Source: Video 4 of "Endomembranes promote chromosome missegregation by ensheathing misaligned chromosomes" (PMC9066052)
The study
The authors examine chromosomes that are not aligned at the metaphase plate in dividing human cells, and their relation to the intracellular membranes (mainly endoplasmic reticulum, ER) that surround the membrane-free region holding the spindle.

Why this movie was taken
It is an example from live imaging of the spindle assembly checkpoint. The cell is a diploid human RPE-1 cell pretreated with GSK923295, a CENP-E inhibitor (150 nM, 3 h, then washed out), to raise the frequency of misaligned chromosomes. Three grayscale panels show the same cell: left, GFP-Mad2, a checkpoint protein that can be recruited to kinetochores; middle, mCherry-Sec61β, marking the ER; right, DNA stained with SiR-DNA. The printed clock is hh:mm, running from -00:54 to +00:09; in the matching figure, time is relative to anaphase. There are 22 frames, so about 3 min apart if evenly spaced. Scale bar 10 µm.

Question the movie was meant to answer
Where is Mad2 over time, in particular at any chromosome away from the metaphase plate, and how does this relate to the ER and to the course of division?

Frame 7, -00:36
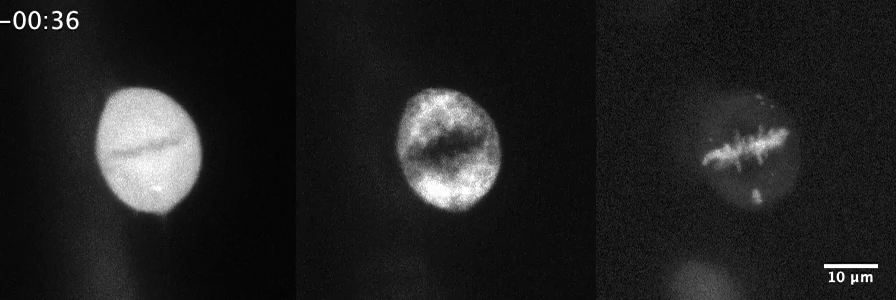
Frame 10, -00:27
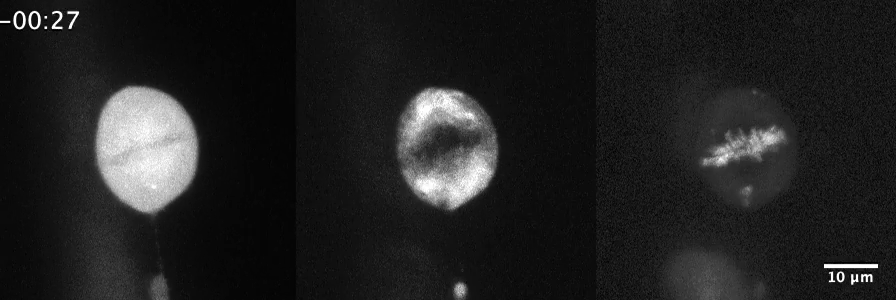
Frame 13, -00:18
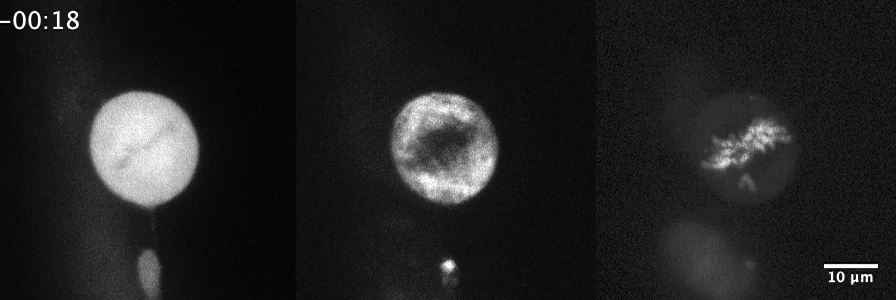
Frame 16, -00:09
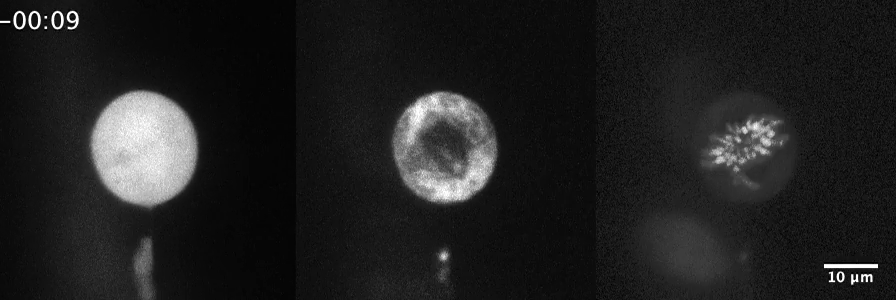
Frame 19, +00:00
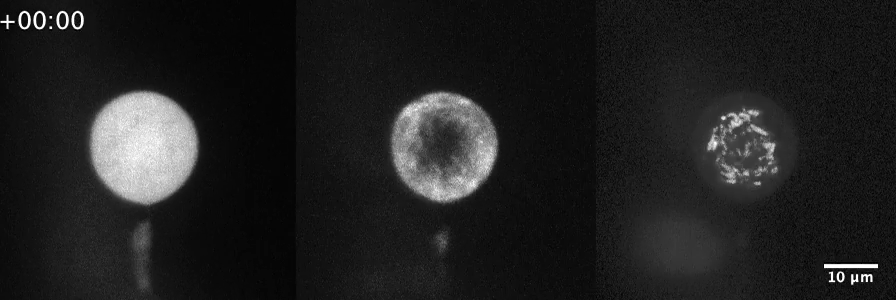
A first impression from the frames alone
Mad2 leaves the ER-embedded chromosome before it moves toward the plate. Seen: the Mad2 focus is compact at -00:27, faint at -00:24 and undetectable from -00:21. The DNA is still separated from the plate and bordered by Sec61β. Only afterwards does the DNA become a V with its apex leading and approach the plate's edge (-00:18 to -00:15). Known: Mad2 loss reports microtubule occupancy, not alignment or biorientation. Inference: the kinetochore was probably captured while still among membranes, and the attachment then pulled the centromere out while arms or membrane lagged. So ER surroundings may slow stable capture without preventing it, and checkpoint satisfaction is separable from leaving the ER. A syntelic or merotelic attachment would give the same Mad2 loss.

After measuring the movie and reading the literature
Checkpoint signal fades before stray chromosome moves inward
In one filmed cell, a stray chromosome lying among internal membranes lost its visible "not attached yet" signal one frame (3 minutes) before it jumped towards the other chromosomes, but the dividing apparatus tilted in the same minutes, so neither the exact order nor the cause is proven.

What cannot be settled comes first. This is 1 chromosome in 1 cell, with no microtubule, centromere or depth information, and no other movie carries Mad2. The one geometry test that could be run was mixed.

The fade is real. A Mad2 focus on the plate-facing side of a polar, ER-surrounded chromosome is strong to -27 min, about 30% weaker at -24 and within noise from -21 (z 7.6, 5.5, 2.7). GFP is constant, and the same spot implanted later is recovered; at half strength it becomes marginal, so 'gone' means below about half.

In the image plane the fast step follows one frame later: apex 6.3 to 4.5 µm from the plate midline between -21 and -18, then 2.6 µm, with the DNA drawn into an apex-first V, at all thresholds. The apex leaves the bright ER only at -15 (0.79 to 0.26).

Several measurements count against a clean order. The chromosome drifted inwards about 1 µm earlier with Mad2 full, and shifted about 1 µm sideways during the first dimming. The spindle begins to tilt at -21, exactly when Mad2 vanishes, and the chromosome's DNA dims then too. Mad2 was also weak in frame 1 and recovered. If the movie is a single slice, the chromosome was truly at 5.8 µm by -21, so loss and movement would coincide. Rigid tilt cannot itself produce the approach, but it blurs the lag.

The likeliest cause is capture by microtubules in or at the edge of the ER (inference, about 50%). Sound biorientation is not shown: a separate DNA body remains below the plate to -3 min, and DNA later lies between the sets and near the furrow, though its identity was not tracked through anaphase onset.

The paper holds part of this. Mad2 loss from ensheathed chromosomes while Sec61β stays high is in its text and Fig 3E, and rescued chromosomes are said to become free first (Fig S5G). It attributes checkpoint loss without congression to exhaustion. Fig 3D, apparently this cell, skips from -27 to 0. Fixed-cell Mad2 in Fig S2 gives no timing. Independently, Mad2 decline before fast movement is known for polar kinetochores after CENP-E inhibitor washout in RPE-1 (PMC12540835, 54 pairs), without ER.

What is left is one suggestive ordering relative to ER exit. It raises, for this cell only, the question whether late attachment rather than exhaustion ended the signal. Realigning the authors' 72 tracked cells to movement onset would test it.

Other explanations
1) Plane or tilt change hides the kinetochore or the true order (about 25%). For: tilt and DNA dimming start at f12. Against: Mad2 is down about 30% at f11 before the tilt; the apex stays visible in f13-f15 without a spot. Rigid tilt alone does not make the approach: in a full projection the chromosome would need a depth offset of 8.9-12.6 µm at f13-f14, too large for this cell (inference); at f12 an offset of only 1.7 µm suffices, so f12 itself is uninformative about movement. In a single slice the true distance shrinks even more, which supports movement but not the lag. Slice or projection is not stated in the Methods passages read. 
2) Checkpoint exhaustion without attachment (about 15%), the authors' general view for missegregated chromosomes. For: population Mad2 falls while Sec61β stays high (Fig 3E). Against here: plateau, loss over about 6 min, then directed motion. 
3) Lateral attachment or dynein stripping lowers Mad2 and moves it without stable end-on binding (about 5%). 
4) ER rearrangement or rotation carries it passively (about 5%); does not explain the apex-first V.

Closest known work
PMC12540835 (opened), nearest: RPE-1, CENP-E inhibitor washout, 54 kinetochore pairs in 14 cells; Mad2 starts falling on average before fast movement, continues during it, and also falls on kinetochores that do not move. Same: treatment type, cell line, order. Different: no ER marker or mention (no match for 'membrane' or 'ensheath'); their early loss is partial. 
PMC9066052 (source, opened): population Mad2 loss on ensheathed chromosomes; exit from ER before rescue. 
PMC4686852 (opened): stable end-on attachment without biorientation removes Mad2 and satisfies the checkpoint. 
PMC12540731 (opened for terms only, a check, no match). 
Left as new: only the single-chromosome order relative to ER exit, in one cell.

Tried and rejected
Rejected: bleaching, gain change, repeated frames, detection failure above about 70% of signal; panel misregistration (first panel cropped 4 px); edge peaks; threshold choice; tilt as the sole cause of approach. Not rejected: kinetochore depth change at f12, and coincident rather than prior Mad2 loss in a single-slice geometry.

